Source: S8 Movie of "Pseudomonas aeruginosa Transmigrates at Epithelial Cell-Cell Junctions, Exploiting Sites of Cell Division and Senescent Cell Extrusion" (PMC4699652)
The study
The authors infect confluent monolayers of MDCK cells (a polarized epithelial line) with the bacterium Pseudomonas aeruginosa, film live by 3D and time-lapse microscopy, and ask how bacteria cross the layer and behave on its basal side, comparing wild type with motility and toxin-secretion mutants.

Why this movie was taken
It supplies tracks for measuring bacterial movement in the basal compartment, the space under the cells. Wild-type strain CHA carrying mCherry was added to MDCK-EGFP cells; after about 4 h, early crossing sites were located by eye and filmed by spinning-disk confocal microscopy. Bacteria are shown in white; the caption and text name no host-cell signal in this view. Coloured lines with small circles are some trajectories, drawn with the ImageJ plugin MTrackJ; they are annotations, not fluorescence. Single panel. The printed clock runs from 04:13 to 06:00, apparently hours:minutes after infection. The methods give one image every 30 s, but the clock and frame count suggest about 1 min per distinct frame. No scale bar.

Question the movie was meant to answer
How do wild-type bacteria move beneath the epithelial layer, along what paths, how fast, and singly or together?

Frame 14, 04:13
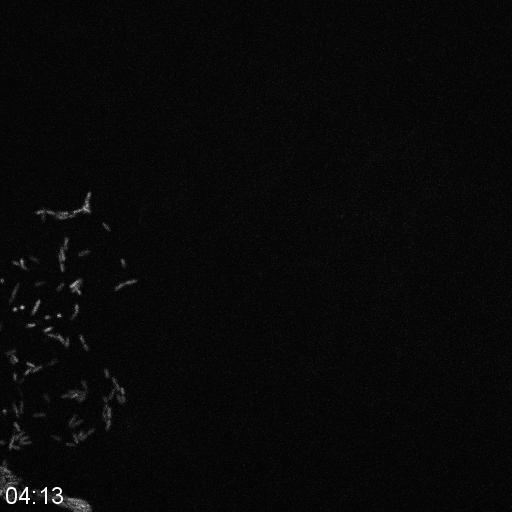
Wild-type Pseudomonas aeruginosa has breached an MDCK epithelium and is occupying the thin space between the cells' basal surfaces and their support. An intact layer denies it this space: tight junctions seal neighbouring cells together, and the basal membranes adhere to the matrix beneath. From other work, the bacterium swims with one polar flagellum and crawls by twitching, in which type IV pili extend, attach and retract to pull the rod along a surface. Its type III secretion system injects toxins that can collapse the host cytoskeleton and loosen adhesion. The tracks should show how the bacteria travel in this confined space, and whether alone or in groups.

At 04:13 the invasion is still local. mCherry marks several dozen bacteria on one side of the field, while the rest is empty, so they have probably spread from a crossing site at or beyond that edge. Since the film's start at 04:00 most of these rods have changed place, while the occupied area has hardly grown. Many are single rods; others lie in small clusters or end-to-end files, notably at the outer margin, as expected if they squeeze along narrow paths, perhaps beneath cell borders. Compact dots are probably rods standing on end. The dense mass at the near corner is what remains of a packed band that at 04:00 curved around a rounded bare patch and has been thinning since, so bacteria were already crowding along an outline before this frame.

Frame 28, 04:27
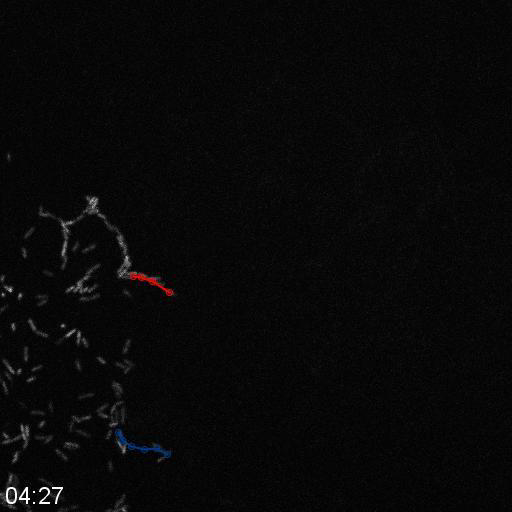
The bacteria are now pushing outward in single file, with a few leaders opening paths and others following. The upper rods have linked into chains that meet at a branch point and curve around a patch about the size of one cell. This strengthens the idea that they follow cell borders, where the seam between two cells may offer a gap. Host cells are unseen here, but in companion films of the same study with labelled vinculin or actin the files do trace the labelled cells' edges.

The two tracked leaders advance in bursts. One covers most of its path by about 04:22, then nearly stalls until 04:26. The other barely moves until 04:25, then advances about two and a half rod lengths in some two minutes as bacteria pack behind it. A few rod lengths in several minutes is far slower than free swimming and fits twitching, with pauses probably where the host cell still adheres.

Behind the margin, rods lie scattered in many directions, suggesting that the space there is already loosened. The dense corner mass has thinned, so it may have dispersed or left the focal plane.

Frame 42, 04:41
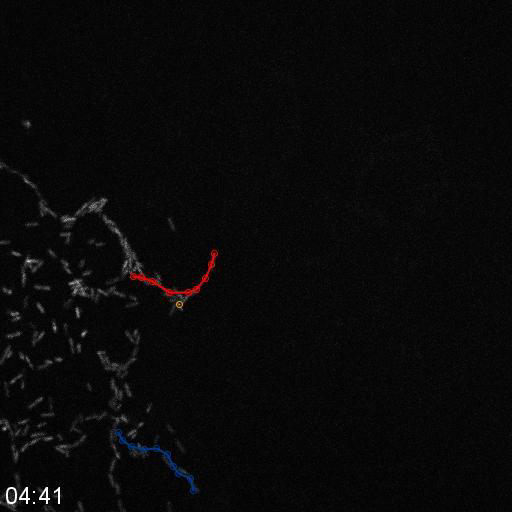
The bacteria are extending a branching network of narrow paths, with followers gathering where routes split. The upper leader advances about five rod lengths, moving by 04:31, pausing from 04:33 to 04:36, then turning along a rounded path by 04:38. Behind it, rods pile up at the bend and a second track starts there, probably where three host cells meet and adhesion has a gap. The lower leader stays stalled until about 04:33, then gains roughly three rod lengths. This stop-and-go pace still fits twitching, though these images cannot show pili.

New files also run along the upper and lower margins. By 04:36 bacteria nearly encircle a cell-sized patch; by 04:41 its inner side has broken into scattered rods. The cell above has perhaps lost its basal hold there, turning a tight path into open space, possibly through injected toxins. One isolated rod lies beyond the files, so bacteria are not strictly confined to these paths.

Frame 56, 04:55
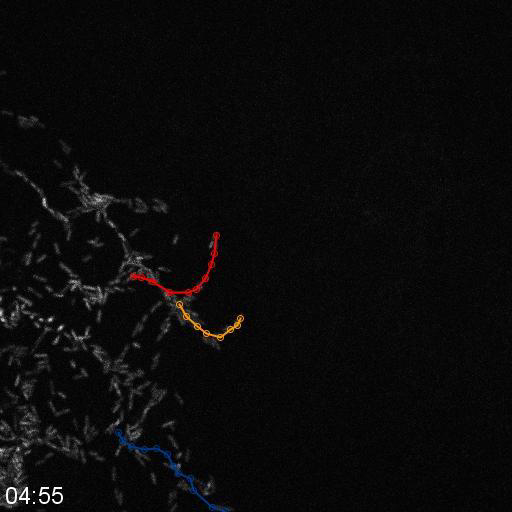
The bacteria are opening new routes from the junctions where they gather, so the network advances by branching. The newest tracked leader sits at its junction until about 04:43, gains some three rod lengths by 04:46, then slows as it rounds a curve and nearly stalls after 04:53. The upper leader moves one or two rod lengths by 04:46 and then stops, while the lower one runs to the edge of view. Followers pack into a wedge where the first two routes split, probably because a gap at a three-cell corner holds many bacteria but each border beyond admits few.

By 04:55 files also radiate from the upper junction, and another links the wedge to the lower network, tracing more cell-like outlines. Behind the front, rods become denser, through arrival, division or both. The nearly encircled patch regained a curved file on its inner side by 04:46–04:48, so bacteria can regroup along an outline after scattering. An outline does not prove that the cell within still holds: in the study's companion film of vinculin-labelled MDCK, focal contacts vanish within about 20 minutes as bacteria line the cell's edge, while the space beneath its middle is still bare.

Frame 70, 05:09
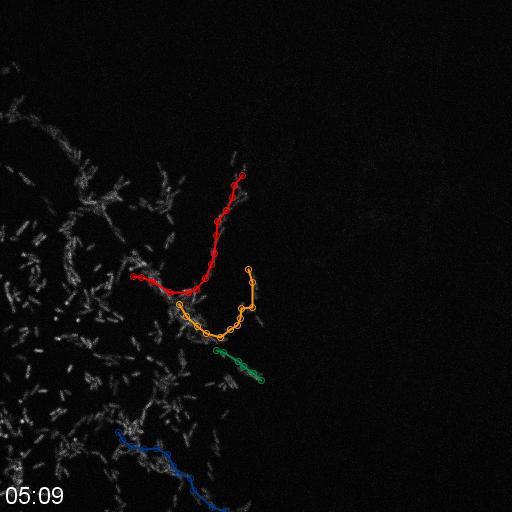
The bacteria keep extending files outward, while those behind loosen into scattered rods, so the tight-path zone advances with the front. The upper leader nearly stalls until about 04:58, gains some five rod lengths by 05:04, then its track stops, although other rods lie just beyond it by 05:09. The second restarts after 05:00, jogs sideways and turns along another curve. A third leader, tracked from the bend in that route, gains about four rod lengths by 05:07. Such separate bursts suggest local obstacles, probably patches of basal adhesion, and still fit twitching.

Rods leaving the upper junction collect at a new node by 05:00, and files extend from it by 05:07–05:09, repeating the gather-then-branch pattern. Meanwhile the wedge stays occupied, but its link to the lower network breaks into scattered rods by about 05:01 and re-forms only briefly near 05:07. Behind the front, basal membranes have probably loosened from their support, possibly under injected toxins, though focus could contribute. The encircled patch's inner border loosens and partly re-forms by 05:09, and its centre stays nearly free of bacteria.

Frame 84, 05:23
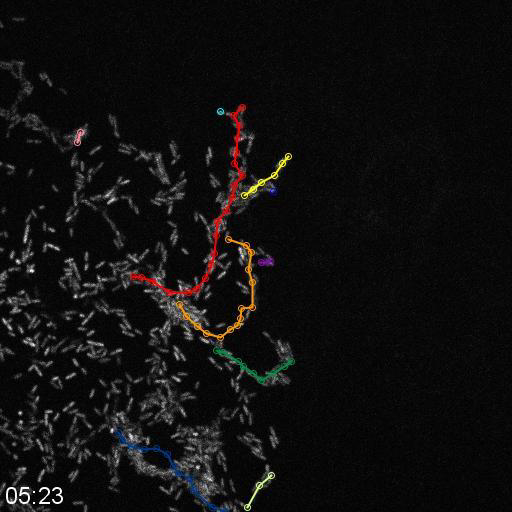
The bacteria are now rounding whole cell-sized patches and branching again beyond them, so the invasion still spreads along narrow routes. The second leader curls back toward the upper route by 05:16, nearly closing a loop. The third turns sharply by 05:14 and gains over two rod lengths by 05:18, with followers already bending round the next patch. This supports paths under cell borders. Some rods also lie inside the loop, so hold there is probably weakening.

The upper leader's stop was only a pause: it advances by 05:11, waits, jumps by 05:16, then slows. A branch leader beside it barely moves until 05:18, then gains some three rod lengths by 05:23, and several new leaders emerge along the front.

Behind them, upper files loosen into scattered rods as the wedge refills and the lower cluster swells. Fourteen minutes is too short for division alone to explain much crowding, so bacteria probably also arrive from behind.

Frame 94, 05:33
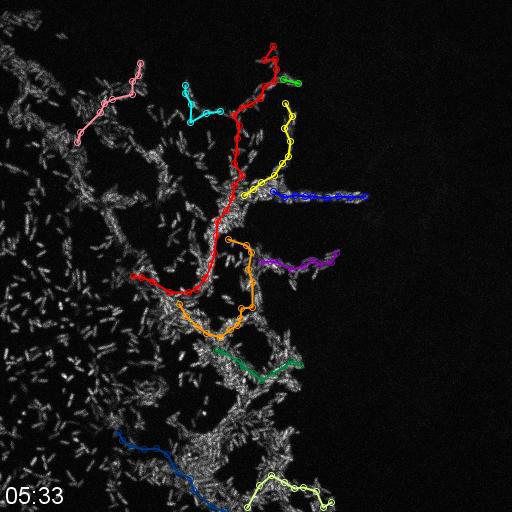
The bacteria are now advancing on many routes at once, and the crowd behind them is sorting into a tight mesh around cell-sized gaps. One new leader runs almost straight for about seven rod lengths in ten minutes at a fairly steady pace, with a file behind it. A neighbouring leader stalls until 05:27, then gains about five, while the second loop's leader barely moves. Such different paces side by side still point to local obstacles, probably basal adhesion.

A dense crowd appears in the lower region: bacteria cover a quarter of it at 05:23 and about half by 05:26, much too fast for division, so they streamed in or came into focus. By 05:33 coverage falls back to a third as gaps open within the crowd and bands of packed rods outline several patches that had held scattered rods. Bacteria therefore regroup along outlines after spreading. This need not mean that host cells have re-adhered, since in the companion vinculin film lost focal contacts do not return in the following 40 minutes. The change spans much of the field, so a small focus shift could contribute. Farther back, rods stay scattered.

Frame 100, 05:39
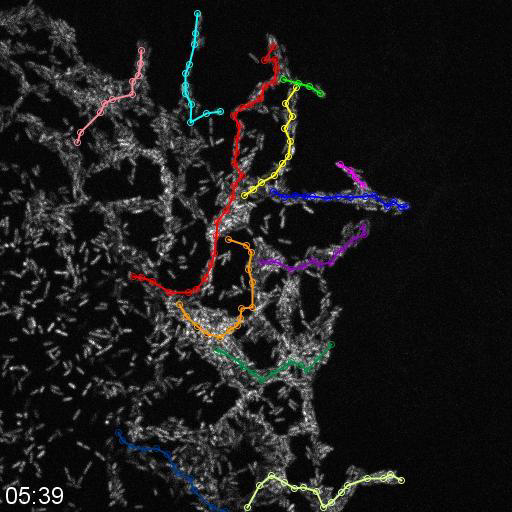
The bacteria are now joining their routes into a continuous mesh, closing loops around cell-sized patches and widening paths opened by pioneers. Below the second loop, a file rounds the outer side of one patch by 05:35 and thickens by 05:37. A thin file also bridges two neighbouring routes by 05:36; three minutes later it is a broad, crowded band with gaps. That is too fast for division, so followers probably pour through once a few rods have pried the basal membrane up.

The straight-running leader slows and veers at 05:36 while another bacterium splits off the opposite way, a Y-fork expected where three cells meet. Elsewhere an upper and a lower leader each gain about six rod lengths, while others barely advance, so obstacles still seem local. The long-stalled leader on the curved upper route meets the adjoining branch by 05:39, completing an outline. Behind the front, the mesh also tightens in the upper region, but one bare patch in the lower crowd largely fills in, so not all borders persist.

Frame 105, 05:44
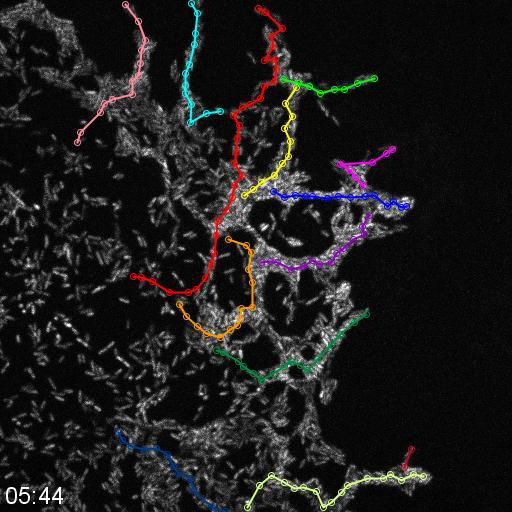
The bacteria are still opening fresh routes at the front, while the tight mesh behind it breaks down again. The upper leader barely moves until 05:41, then gains about three rod lengths by 05:44; another upper leader gains about four, mostly after 05:41. The branch off the straight route turns sharply, jumps over two rod lengths by 05:40, then stalls after 05:41. Another leader advances almost steadily, so obstacles still seem local. The straight-route leader stays put while rods crowd its tip, and bacteria link that route to the one below, closing another cell-sized loop. A lower leader slows as a side branch starts beside it, again gather-then-branch.

Behind the front, upper borders dissolve from 05:42 and rods spill inside the edge of the loop first closed by the second leader. The earlier tightening there was therefore transient, though focus could contribute. Several patches nearer the front stay outlined and nearly bare. Bacteria favour the borders there, but whether those host cells still adhere cannot be read from the outlines, because a cell can lose its focal contacts while bacteria are still only at its edge.

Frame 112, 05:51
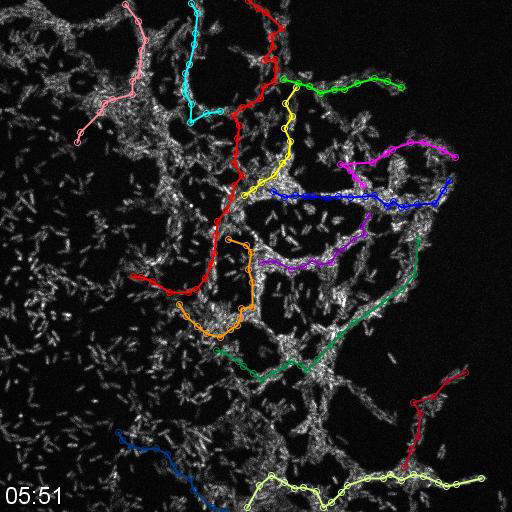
The bacteria are closing another loop at the front while spreading under cells they had already surrounded. One leader runs about eight rod lengths along an arc, including over two and a half in the minute after 05:48, and meets a crowd pushing off the straight route by 05:49. The straight-route leader resumes after 05:46 and turns by 05:50 toward the branch leader, which curves in to meet it. Below, a side-branch leader bends sharply near 05:48 and then speeds off. Its neighbour stalls until about 05:47 before advancing. These converging paths again favour travel around cell outlines.

Behind them, more than a dozen separate rods come to lie across the patch below the straight route although its border stays packed, and the file dividing the next patches breaks up by 05:49–05:51 into similarly scattered rods. Bacteria have probably wedged between the basal membrane and its support while others still crowd the border. In the companion vinculin film, rods beneath the labelled cell leave rod-shaped shadows in its basal signal, so a host membrane can stay draped over the bacteria instead of lifting clear.

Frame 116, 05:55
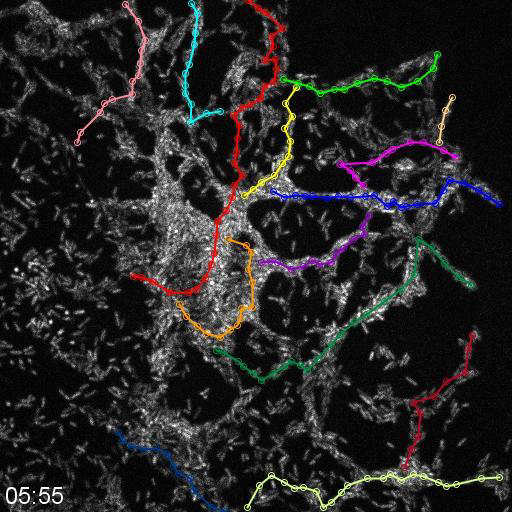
The bacteria are now packing beneath cells they had surrounded, while leaders at the front keep fanning out. Inside the loop first closed by the second leader, a crowd at the lower end spreads from about a third to two thirds of the patch between 05:51 and 05:53. By 05:55 it continues across the neighbouring patches as one dense mass. Four minutes is too short for division, so bacteria must have converged or come into focus; files nearer the front stay sharp, which makes a general focus shift a weaker explanation. The packing is too tight to count rods throughout, and they may lie more than one deep, but one focal plane cannot show it. The host cells have perhaps been raised off their support or are dying, though they are unseen here.

At the front, the straight-route leader and a newly tracked one leave the point where routes met in different directions, each gaining about four rod lengths. The long lower leader turns sharply at its junction and runs about five, whereas two others jump by 05:53 and then stall. Between these routes, a file projecting into bare territory dissolves into scattered rods by 05:54. Here bacteria spread beneath a cell before fully encircling it, so encirclement is not always required first.

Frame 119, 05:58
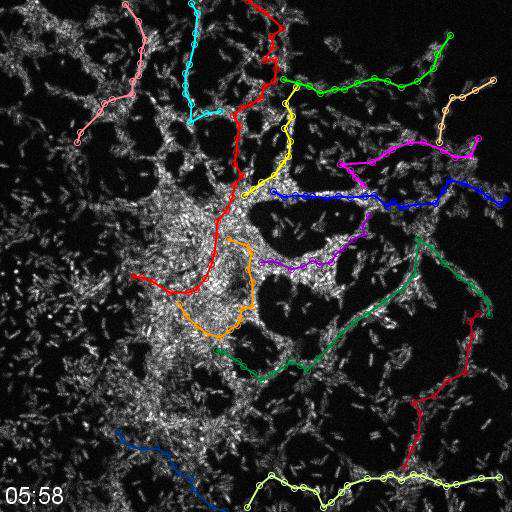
The bacteria are now flooding beneath one host cell after another around the dense mass, while the front keeps tracing outlines. A broad patch just beyond the third leader's early route stays nearly bare until 05:57, then mostly fills within about a minute from the side where bacteria had crowded, and the file below the straight route broadens just as abruptly. The small gap between the second and third leaders' routes stays open, as do the gaps just above the mass. Such sudden, local filling suggests that one cell at a time gives way and neighbours rush in; a focus shift seems less likely because adjoining patches stay sharply outlined. Loss of focal contacts alone probably does not set the moment, since in the companion film contacts go before the space beneath the cell fills. Lifting or collapse of the weakened cell is a possible later step. Rods within the mass are partly resolved and aligned in places.

At the front, the long lower leader and a neighbour approach from opposite sides to within about one rod length, nearly closing another cell outline. Elsewhere, one leader stalls until 05:56 then gains about two rod lengths, and another turns sharply, so stop-and-go crawling persists. The straight-route leader reaches the edge of view at 05:56, so its later pace is not known.

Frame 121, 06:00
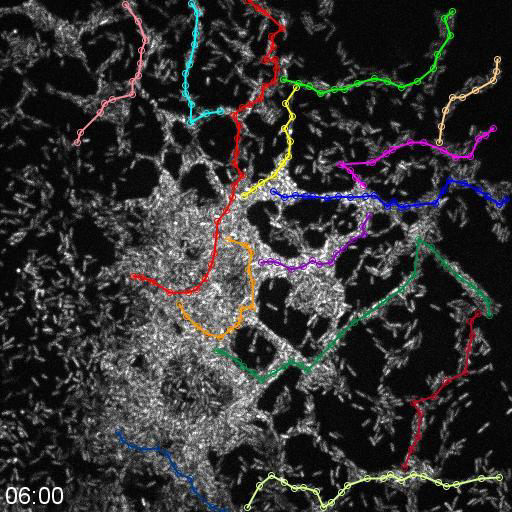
The bacteria end the movie still working in two modes: single-file exploration at the front, and crowded invasion beneath cells behind it. Below the straight route, a broad crowd bulges about three rod lengths into a surrounded patch in two minutes, while rods from the border of the patch above split it into smaller gaps. The dense mass also spreads downward, closing gaps and leaving one patch of sparser rods ringed by bacteria. This is again too fast for division, so neighbours must be crowding in where single host cells give way. The small patch between the second and third leaders' routes keeps its sharp border and only a few rods inside. Its host cell still excludes the crowd, perhaps by lying close to its support, but that does not show intact focal contacts.

At the front, three upper leaders gain only one or two rod lengths each, one after a sideways jog. The lower pair stop about one rod length apart, and by 06:00 followers crowd the gap between them, so the outline is all but closed. Across the movie, pauses and bursts up to about three rod lengths per minute fit twitching rather than free swimming, though neither pili nor host membranes are visible.

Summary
*Pseudomonas* that has breached the epithelium spreads beneath it in two linked modes: pioneers crawl in file along narrow paths, probably under cell borders, and followers widen these and invade beneath the cells. From 04:00 to 04:13 several dozen bacteria occupied one side of the field. From 04:16 tracked leaders advanced in bursts, and by 04:55 files branched from crowded nodes around cell-sized patches. Between 05:09 and 05:33 routes multiplied and looped, while rods behind the front loosened, then partly regrouped into a mesh. From 05:39 to 05:51 paths thickened and bacteria entered patches they had already surrounded. A dense mass formed by 05:55 and neighbouring patches filled until 06:00, while leaders still explored beyond. The area covered by bacteria rose about 13-fold from 05:09 to 06:00, and single patches filled within minutes. This outpaces division, so bacteria must have converged or come into focus. Injected toxins and lost basal adhesion are plausible causes. Neither is visible here, but in the study's companion films focal contacts and actin bundles disappear as files reach a labelled cell.

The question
The movie answers this partly. Leaders follow curved, branching paths around cell-sized patches (04:55, 05:33, 05:51), usually with followers in file. Behind them bacteria form crowds or scatter as single rods, so movement is both single and collective. Leaders pause for minutes, then burst at up to about three rod lengths per minute; their averages are mostly below one. If a rod is about 2 µm long, the bursts reach roughly 0.1 µm per second, near the median twitching speed of 0.074 µm per second measured inside corneal cells [PMC6703432]. Pili are not visible, however. Flagellum-deficient bacteria in a companion film also travel beneath the layer, mostly as single rods on back-and-forth paths, so a flagellum is not essential for movement there. Without a scale bar, true speeds cannot be read. Tracks cover mainly leaders at the front, some of which leave the view, and one-minute sampling could miss swimming among the scattered rods. Travel under borders is an inference in this film, strengthened by companion films in which files run along the edges of cells with labelled vinculin or actin.

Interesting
1. Bacteria gather at nodes before new files branch off (04:41, 04:55, 05:09). Three-cell corners may offer gaps where numbers build up until a border yields. The pattern is clear; its cause is moderately likely. Image a host membrane and a basal adhesion marker together, and compare pilus mutants.

2. Some surrounded patches fill within about a minute while neighbours stay bare (05:57–06:00). Loss of focal contacts probably comes earlier: in the companion vinculin film they vanish while the cell's underside is still bare, and they do not return. Sudden filling may therefore mark a later step, such as lifting or collapse of the weakened cell. Bare gaps also reappear in crowds (05:26–05:33, 06:00), through regrouping along borders, membrane settling or a focus shift. Confidence is low to moderate. Record z-stacks with a basal-membrane label and a death dye, comparing toxin-secretion mutants.

3. Bacteria become densest in a zone behind the front, while the rear stays sparse (05:33, 06:00), and the invaded area grows faster after about 05:23. Followers may be drawn forward, perhaps by nutrients from damaged cells, or rear bacteria may have left the focal plane. Confidence is low. Track rear bacteria at subsecond intervals in 3D, and test chemotaxis mutants.

